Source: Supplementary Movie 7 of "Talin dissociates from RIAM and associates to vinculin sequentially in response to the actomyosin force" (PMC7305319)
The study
The authors use a cell-free microscopy assay with purified proteins to test how pulling by actin and myosin II affects the binding of two partners, RIAM and vinculin, to different domains of the adhesion protein talin.

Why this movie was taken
It follows both partners and actin together in the same disks. Glass is micropatterned with disks (designed 5 µm wide, 30 µm apart) coated with a talin construct containing R1-R2-R3, which has RIAM- and vinculin-binding sites, and an actin-binding domain. The solution contains 100 nM mCherry-RIAM 1-306, 100 nM EGFP-vinculin head (Vh), 2.4 µM actin (1% Alexa647-labelled) and 50 nM unlabelled myosin II. Panels, left to right: RIAM, Vh, actin, and a merge (RIAM red, Vh green). The first three use the "fire" colour scale for fluorescence intensity. "AM" means actomyosin. One frame every 20 s, clock printed, 0 to 1500 s. Scale bar 10 µm.

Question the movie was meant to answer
How do the RIAM, Vh and actin signals at the talin-coated disks change over time, if at all, and how do their timings compare?

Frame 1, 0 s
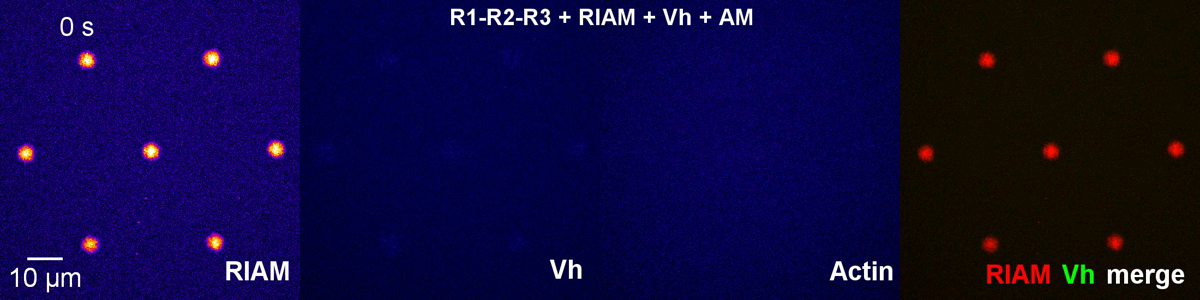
Each disk is a minimal adhesion site: talin's R1-R2-R3 helical bundles, fixed to the glass and joined to an actin-binding domain that filaments can grab. From other work, RIAM docks on the folded bundles, R2-R3 in particular, whereas the helices that bind vinculin are buried inside those bundles and become accessible when force pulls them open, R3 being the least stable. Vh lacks vinculin's autoinhibitory tail, so its binding should be limited mainly by whether talin exposes these sites. Actin has to polymerise, bind talin and be pulled by myosin II before force can build, and the experiment asks whether that pulling makes talin exchange RIAM for vinculin.

At 0 s talin is in a RIAM-bound state. RIAM is already concentrated on all seven disks well above the solution background, so the coated talin is probably largely folded and binding competent. Vh is barely detectable at the same positions and the merge shows only RIAM, suggesting that few vinculin sites are open, although intensities cannot be compared directly between the two fluorophores. Actin shows no resolvable filaments or enrichment at disks, even in the close-up, so it is probably still mostly monomeric and there is no visible network through which myosin could load talin.

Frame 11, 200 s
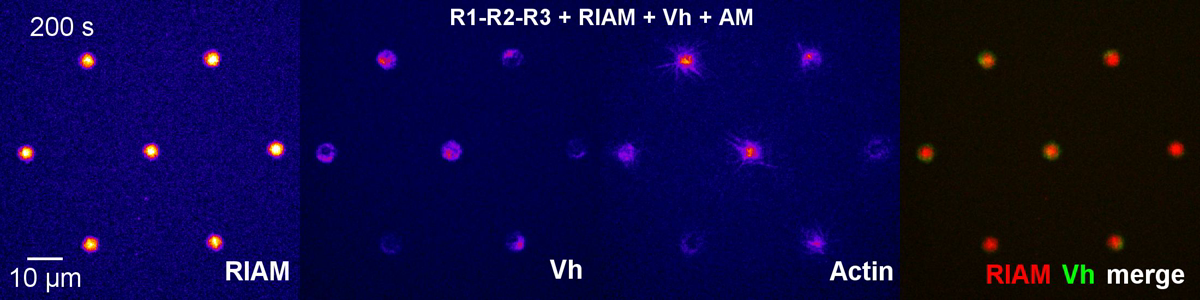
Talin is beginning to swap RIAM for vinculin where actomyosin assembles on it. Actin first becomes visible at the upper-left and central disks around 60–80 s, then spreads as arcs and rings that fill inward. By 200 s these two disks carry dense cores with radiating bundles, as expected if myosin II is compacting talin-anchored filaments, although myosin is unlabelled. The early rim may reflect denser talin or easier filament access there.

Vh follows actin within about 20 s on every disk, detectable by about 100 s on the first two, and copies actin's geography: arcs and rings first, strongest at actin-rich disks, and weak at the two where actin lags. Because Vh lacks vinculin's actin-binding tail, it is probably reporting locally stretched talin rather than binding filaments, though this movie alone cannot prove force is required.

RIAM holds steady or rises slightly until actin arrives, then starts to fall almost as soon as Vh appears. By 200 s it is down by roughly 10–20% on the five disks with clear Vh, but by 5% or less on the two where actin lags, and on several disks it stays highest where Vh is weakest. Disks imaged together losing RIAM at different times argues against bleaching and suggests that opening talin itself releases RIAM.

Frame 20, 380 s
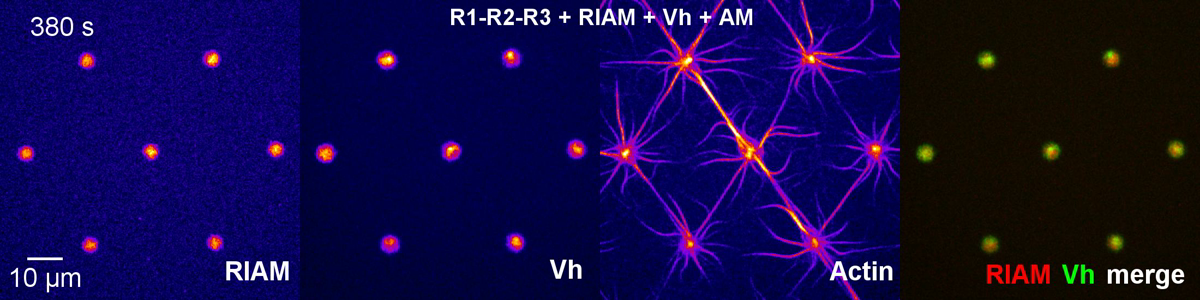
Talin goes through its main shift from RIAM-bound towards vinculin-bound as the actomyosin on it matures. RIAM falls fastest in this interval, to about 60–70% of its starting level on every disk, while Vh rises and fills in, including on the two disks that lagged. Vh stays essentially confined to the disks even when actin bundles extend far beyond them, supporting the view that it reports exposed talin sites rather than actin binding.

The actin asters lengthen, their filaments merge into thicker bundles, and some bend or curl, probably through myosin II crosslinking and sliding. The first faint bridges span neighbouring asters by about 340 s, and by 360–380 s several are straight, probably taut bundles. Much of the RIAM loss precedes these bridges, so contraction within each aster may be enough to open talin.

The likely mechanism is that stretching unfolds R2-R3, destroying RIAM's folded docking surface (a switch proposed from single-molecule work, PMC4941051), while bound Vh keeps the helices open. Bleaching is a minor cause: in the study's companion movie, RIAM on disks without actomyosin loses less than 10% over 1200 s. Within the upper-right disk RIAM also stays prominent where Vh is weaker, which fits local exchange.

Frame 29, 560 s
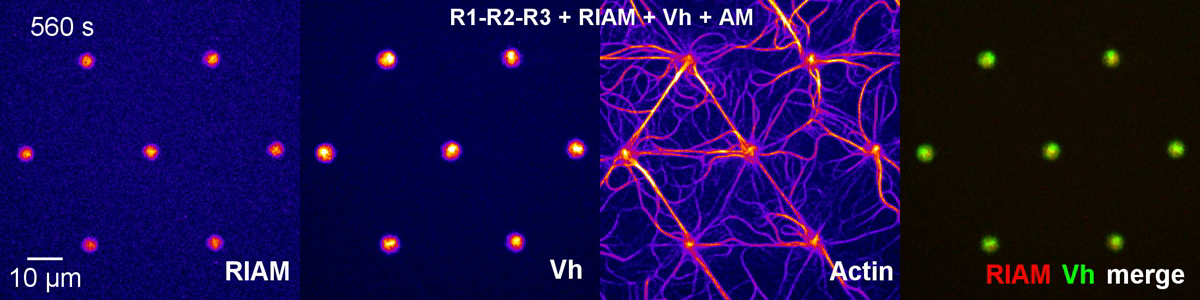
The talin disks keep moving from RIAM to vinculin, now much more uniformly, but the two signals no longer keep pace. Vh still brightens on all seven disks, by roughly a fifth to a half, whereas RIAM loses only a little more and settles near half its starting level on every disk. Even the upper-right disk, which had kept a RIAM-rich patch, now reads mostly Vh. R1-R3 contains five vinculin sites (PMC4941051), so talin that has already lost RIAM may go on exposing further sites. The residual RIAM may mark talin that is still folded or poorly engaged by actin.

The actomyosin network is meanwhile rebuilding itself. Bridges now link most neighbouring disks, but they are short-lived: the one from the central to the right disk forms by 400 s, kinks, straightens, and is gone by 560 s, when bundles meet in a forked junction instead. Other bundles loop and curl, consistent with myosin-driven sliding and buckling. Vh does not fall at either disk that lost this bridge, so other bundles probably still load talin, or bound Vh keeps its helices open.

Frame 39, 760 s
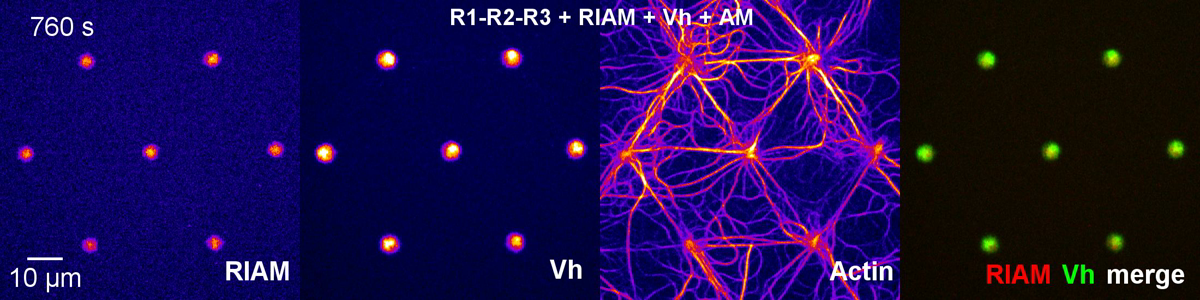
Talin now holds a mostly vinculin-bound state while the actomyosin pulling on it keeps breaking and re-forming. Vh stays confined to all seven disks and still climbs, by about a fifth at the upper-right and lower-left disks but hardly at all at the lower-right one, while RIAM sinks only slightly, staying near half its starting level. The exchange has slowed, probably because the most easily opened talin has already been converted.

The network turns over far faster. The bundles between the upper-right and central disks straighten by 600–620 s, then part by 640 s, leaving a frayed stub near the upper-right disk, and a straight connection returns by 740 s. This suggests that myosin-driven tension ruptures or detaches bundles until growing filaments are captured again. The bridge from the central to the right disk re-forms straight at 600–620 s, becomes wavy and forked from 640 to 680 s, straightens again, and by 760 s bends aside before it reaches the right disk. The link between the two lower disks loosens into several strands around 680 s but never disappears, and is straight and thicker by 760 s.

Vh does not fall after these losses, so talin's open state outlasts individual bridges. Bound Vh probably blocks refolding, as it does in single-molecule stretching (PMC4941051), but the remaining aster bundles could also sustain the load.

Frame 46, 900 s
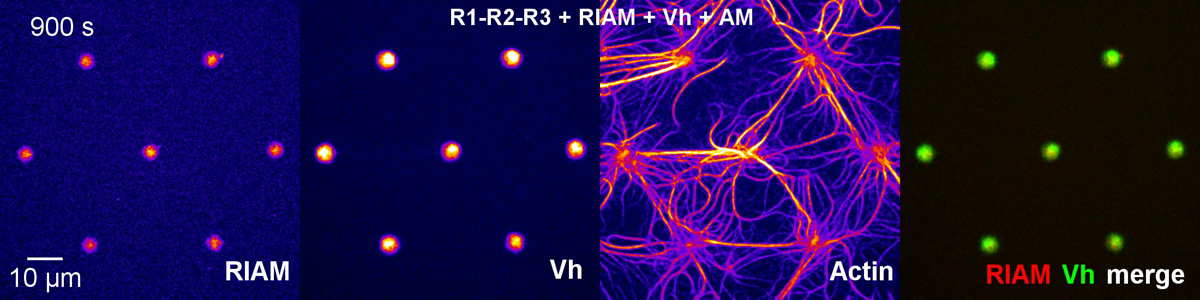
The actomyosin tears itself apart around the upper-left disk, yet talin there goes on gaining vinculin. That disk's links to its neighbours are lost in sequence: the straight bundle to the upper-right disk by 800 s, the thick bundle to the central disk between 840 and 860 s, and the link to the left disk by 900 s. Its remaining bright bundles all run outward, out of view, so unbalanced myosin pulling probably helped rupture or detach the others.

The severed bundle left on the central disk relaxes from nearly straight to curled, then folds onto the bundles toward the left disk, where actin thickens by 900 s. This suggests that the bundle had been under tension and that its filaments are being drawn into another bundle.

Vh does not drop at any disk: it creeps up by several percent at the upper-left disk and by about 15% at the upper-right one, and stays level at the central disk. RIAM shows no general recovery. Talin's open state therefore tolerates major rearrangement of the load and can even keep spreading through it, although the upper-left disk is not force-free, so stabilisation by bound Vh remains unproven.

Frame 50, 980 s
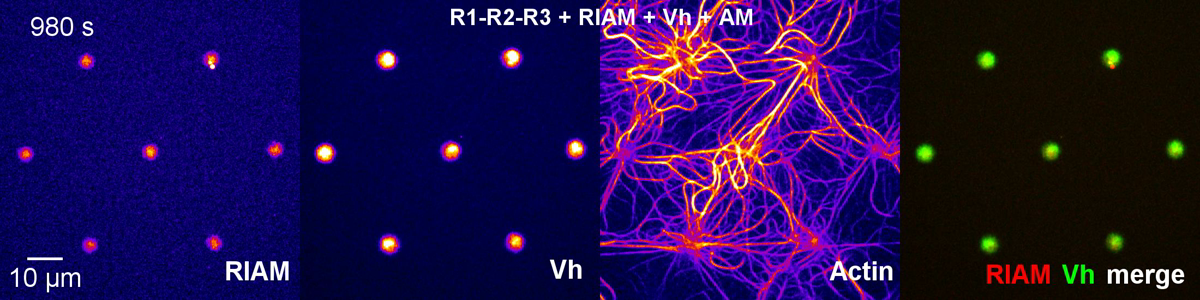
Myosin-built tension is released abruptly at the upper-left disk, yet its talin stays vinculin-bound. The disk's outward bundles merge and brighten until 960 s, then within one 20 s frame they go from straight to a crumpled tangle draped around the disk. Such a recoil suggests that they were taut and lost their far anchorage, which lies out of view. A straight link to the left disk, largely regained by 920 s, weakens again before the recoil, and the tangle then spreads into that space.

Slack spreads at the central disk too: bundles curl into loops from 960 s, and the bright bundle to the lower-right disk dims and bows by 980 s without being lost. The bundles toward the upper-right disk stay straight, so slack and tension coexist on the same talin disk.

Vh shows no drop at the upper-left disk, where it still edges up, and stays within a few percent at the central one; RIAM shows no general recovery. This fits bound Vh holding talin open, but 20 s is short and straight or shorter filaments may still pull. The bright RIAM speck at the upper-right disk's edge at 980 s is probably an aggregate: similar specks have come and gone at that rim since about 680 s, and they are too small for talin refolding.

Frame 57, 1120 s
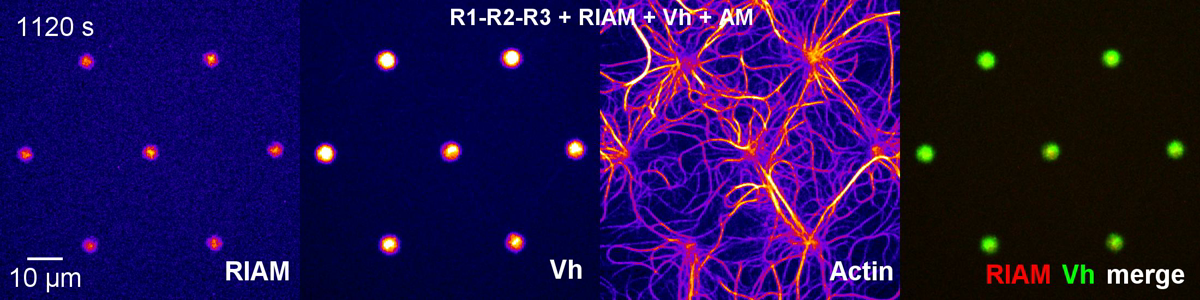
Talin stays vinculin-bound while the actomyosin around it goes through another cycle of tightening and breaking. Myosin probably takes up the slack quickly: by 1000–1020 s the tangle on the upper-left disk and the central loops are being drawn into straight bundles, and the upper-left–left and left–central links are restored. Both links are largely lost by 1080 s, leaving a nearly actin-free gap beside the left disk. Because slack lasts only 20–40 s, talin may simply be reloaded before it can refold.

Actin meanwhile gathers into a thick, straight cable running from the upper-right through the central to the lower-left disk, brightest at 1080 s. It thins by 1100 s and is gone as a cable by 1120 s, when the heaviest bundle instead joins the central and lower-right disks.

Vh keeps creeping up on the other disks, by several percent, and RIAM does not recover. The central disk, which carries the cable, differs slightly: Vh there is flat or a few percent lower while the cable builds, then rises by about 8% as it breaks. More actin overhead thus does not mean more open talin; load may be shared by more molecules under a thick cable, or dense actin may dim Vh optically. The RIAM speck disappears by 1020 s, consistent with a transient aggregate.

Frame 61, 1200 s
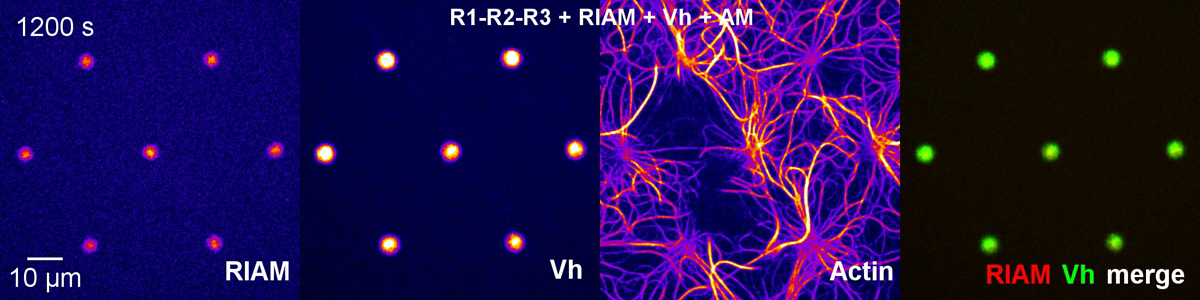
Talin stays in its vinculin-bound state while part of the actin network is left bare. The heavy central–lower-right bundle is lost by 1140 s and the lower-right–right bundle by 1160 s. Bundles from the left and central disks then join into a straight, probably taut link at 1180 s, but only a thin strand remains at 1200 s.

In that same 20 s, the hooked bundle and the mesh below the central disk largely vanish, opening a nearly filament-free gap, while actin thickens on the disk's opposite flank. With only actin and myosin supplied as cytoskeletal proteins, and no severing factor listed, wholesale disassembly is unlikely; the filaments were probably pulled aside after losing an anchorage, or lifted out of focus.

Vh does not fall even at the central disk: it rises by about 6% between 1120 and 1200 s there, where little of the signal is saturated and a loss should show. RIAM shows no sustained recovery; the brief rise at the upper-right disk around 1140–1160 s is another speck. Since the central disk keeps dense actin on one side, continued loading and stabilisation by bound Vh both remain possible.

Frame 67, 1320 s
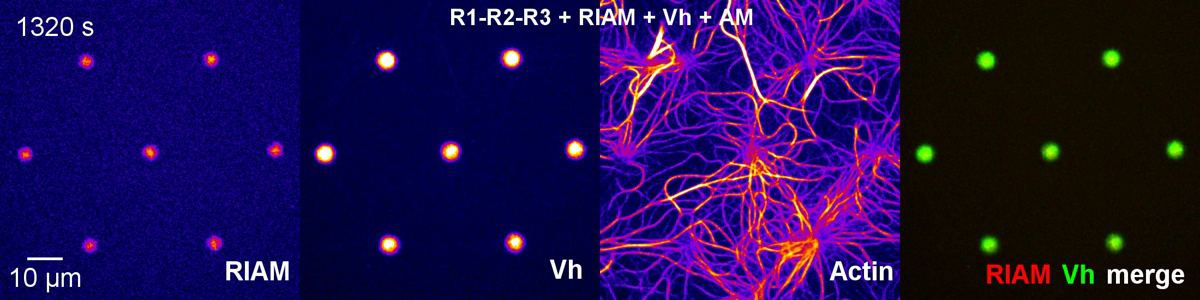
Talin remains vinculin-bound while actin load swings between neighbouring disks. By 1220 s filaments have refilled the gap below the central disk, restoring an all-round aster. Crossing roughly 10 µm in 20 s is probably too fast for growth alone at 2.4 µM actin, so existing filaments likely swung back or returned to focus.

Actin on the upper-left disk surges at 1220 s and has fallen by 1240 s, when straight bundles converge instead on the central disk, whose actin peaks and then falls sharply by 1260 s. A leftward bundle there ends as a free hook by 1280 s, consistent with lost anchorage and slack. The upper-left–left bundle thickens until 1280 s, then thins as actin crumples beside the upper-left disk by 1320 s, while actin gathers at the lower-right disk.

Vh tracks neither surge nor collapse: it is flat at the upper-left disk, already partly saturated there, and climbs steadily through both phases at the central disk and at the lower-right one. RIAM does not recover. Talin occupancy is thus uncoupled from short-term actin density, though remaining filaments may still pull. A speck near the upper-right disk at 1260 s, mainly in RIAM, is probably a passing aggregate.

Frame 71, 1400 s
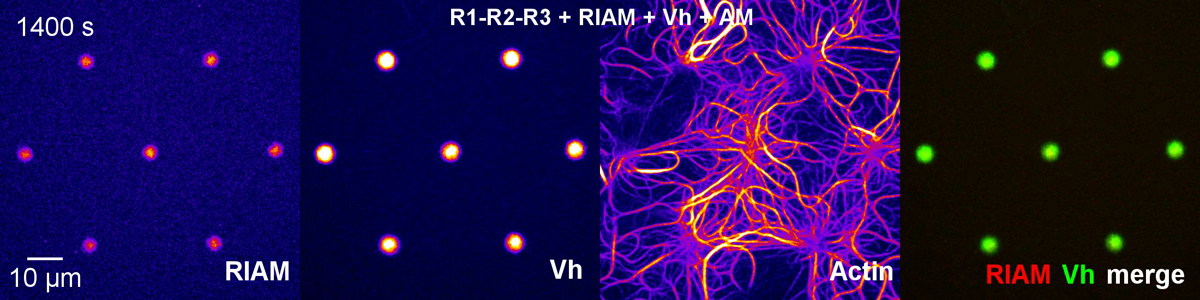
Talin stays vinculin-bound while the actomyosin hands its heaviest bundles from one disk to another. The crumpled actin beside the upper-left disk becomes a smooth, thick arc by 1340 s, and by 1360 s thick bundles sit at the left disk instead. This probably reflects detachment, myosin-driven sliding and recapture by the neighbour's talin, although 20 s sampling cannot prove it is the same bundle.

The upper-left–left link is straight at 1340 s, nearly lost at 1360 s, partly restored at 1380 s, and reduced to one faint strand in a nearly bare gap by 1400 s. Filaments from the left disk meanwhile gather into straight, probably taut bundles toward the central disk, beside a slack or buckled hairpin, so load is probably uneven within a single aster. Actin also thins at the lower-right disk and thickens around the lower-left one.

Vh and RIAM show no matching change at any of these disks. The upper-left disk still holds a bright loop on its outer side, so sustained pulling and stabilisation by bound Vh remain unseparated.

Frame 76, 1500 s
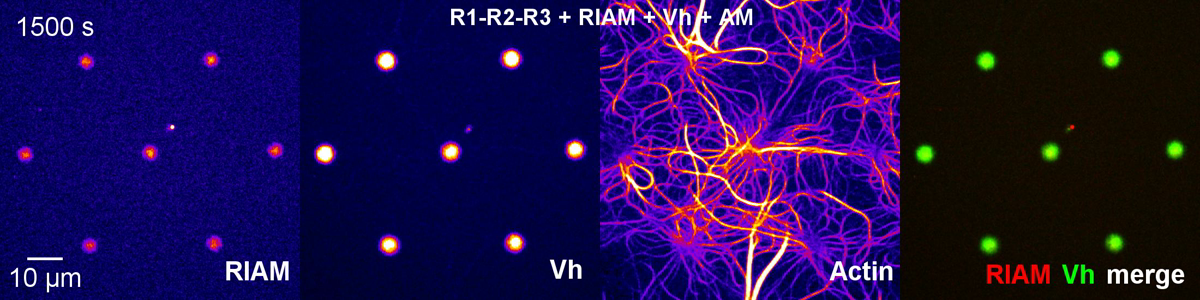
Talin ends the movie mostly vinculin-bound while the actomyosin rewires around it once more. From 1420 s strands link the upper-left disk to the central one, and by 1500 s they form a thick, nearly straight, probably taut bundle. Wavy, apparently slack filaments refill the bare gap beside the left disk. At the central disk, a bright bundle toward the upper-right disk persists from 1440 to 1480 s and is gone by 1500 s, when a bright, straight bundle toward the right disk dominates. Myosin probably keeps gathering, releasing and recapturing the same filaments.

Vh and RIAM on the disks follow none of this. Vh has levelled off at most disks, partly through display saturation, but still climbs at the lower-right disk even as actin there thins to its lowest level since the asters formed. RIAM ends near 40% of its start. The new speck beside the central disk, in RIAM and faintly in Vh, is probably an aggregate.

Overall, RIAM is bound first, actin assembles from about 60 s, and on each disk Vh appears and RIAM starts to fall within tens of seconds of actin's arrival. RIAM then drops early and slows, whereas Vh goes on rising for much longer. This order fits force-driven exchange, and companion disks without actomyosin keep their RIAM, which makes bleaching a minor factor; separating myosin's pull from actin binding still needs a control with actin but no myosin.

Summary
Talin's R1-R2-R3 bundles act as a force-sensitive switch: RIAM binds them folded, whereas vinculin's sites are buried until the helices are pulled apart. At 0 s talin is RIAM-bound, Vh is barely detectable and actin unassembled. Filaments gather on talin from about 60 s, as arcs and rings that fill inward, and Vh follows within about 20 s on each disk in the same pattern. RIAM starts to fall at almost the same moment, disk by disk, and drops fastest before about 380 s, probably because myosin-driven stretching exposes vinculin sites and destroys RIAM's docking surface. Straight actin bundles join neighbouring disks from about 340–360 s, after this exchange has begun. By 560 s RIAM is near half its start; it then sinks slowly to about 40%, while Vh keeps climbing to the end on some disks. The actin keeps breaking, recoiling and reconnecting until 1500 s, notably at 980 and 1200 s, without clear Vh loss or sustained RIAM recovery. Bound Vh may hold talin open, or remaining filaments may keep pulling.

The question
All three signals change. RIAM is strong at 0 s, holds until actin arrives, has lost 30–40% by 380 s and about half by 560 s, then declines slowly. Actin appears from about 60 s and keeps rearranging. Vh is detectable from about 100 s at the first disks and by about 200 s at the last, rises steeply to about 560 s, then gains another 20–55% by 1500 s, with saturation hiding part of the late rise. The order is therefore actin, then Vh and RIAM loss almost together; RIAM reaches half of its total loss at about 245–350 s, before Vh reaches half of its rise at about 315–455 s. The 0, 200, 380, 560 and 760 s frames show this best. The movie answers the timing question clearly but alone only partly supports force-driven exchange. In a companion movie, RIAM disks without actomyosin lose under 10% in 1200 s, while those with actomyosin but no Vh lose over half, so bleaching is minor and Vh is not needed to displace RIAM. Neither movie has actin without myosin, and myosin is unlabelled.

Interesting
First, Vh stays high or rises when bundles around a disk collapse (980 s) or nearby actin clears (1200 s). Bound Vh may block refolding, as in single-molecule stretching (PMC4941051). I am confident of the persistence but not its cause, since actin remains on these disks. Inhibiting myosin or severing actin after 760 s, then washing out Vh, would separate stabilisation from continued pulling.

Second, RIAM loss slows early at about half, while Vh goes on rising and RIAM persists until 1500 s. Some talin may be unengaged by actin, and opened talin may expose its five vinculin sites one after another. A similar fraction of RIAM remains in the companion disks without Vh, so the residue does not depend on vinculin. Single-molecule colocalisation and constructs with fewer or stabilised bundles could test this.

Third, early actin and Vh appear as arcs and rings before filling inward. Rim talin may be denser or easier for filaments to reach. The pattern is clear, the explanation a guess. Labelled talin, different disk sizes and faster imaging would distinguish these.

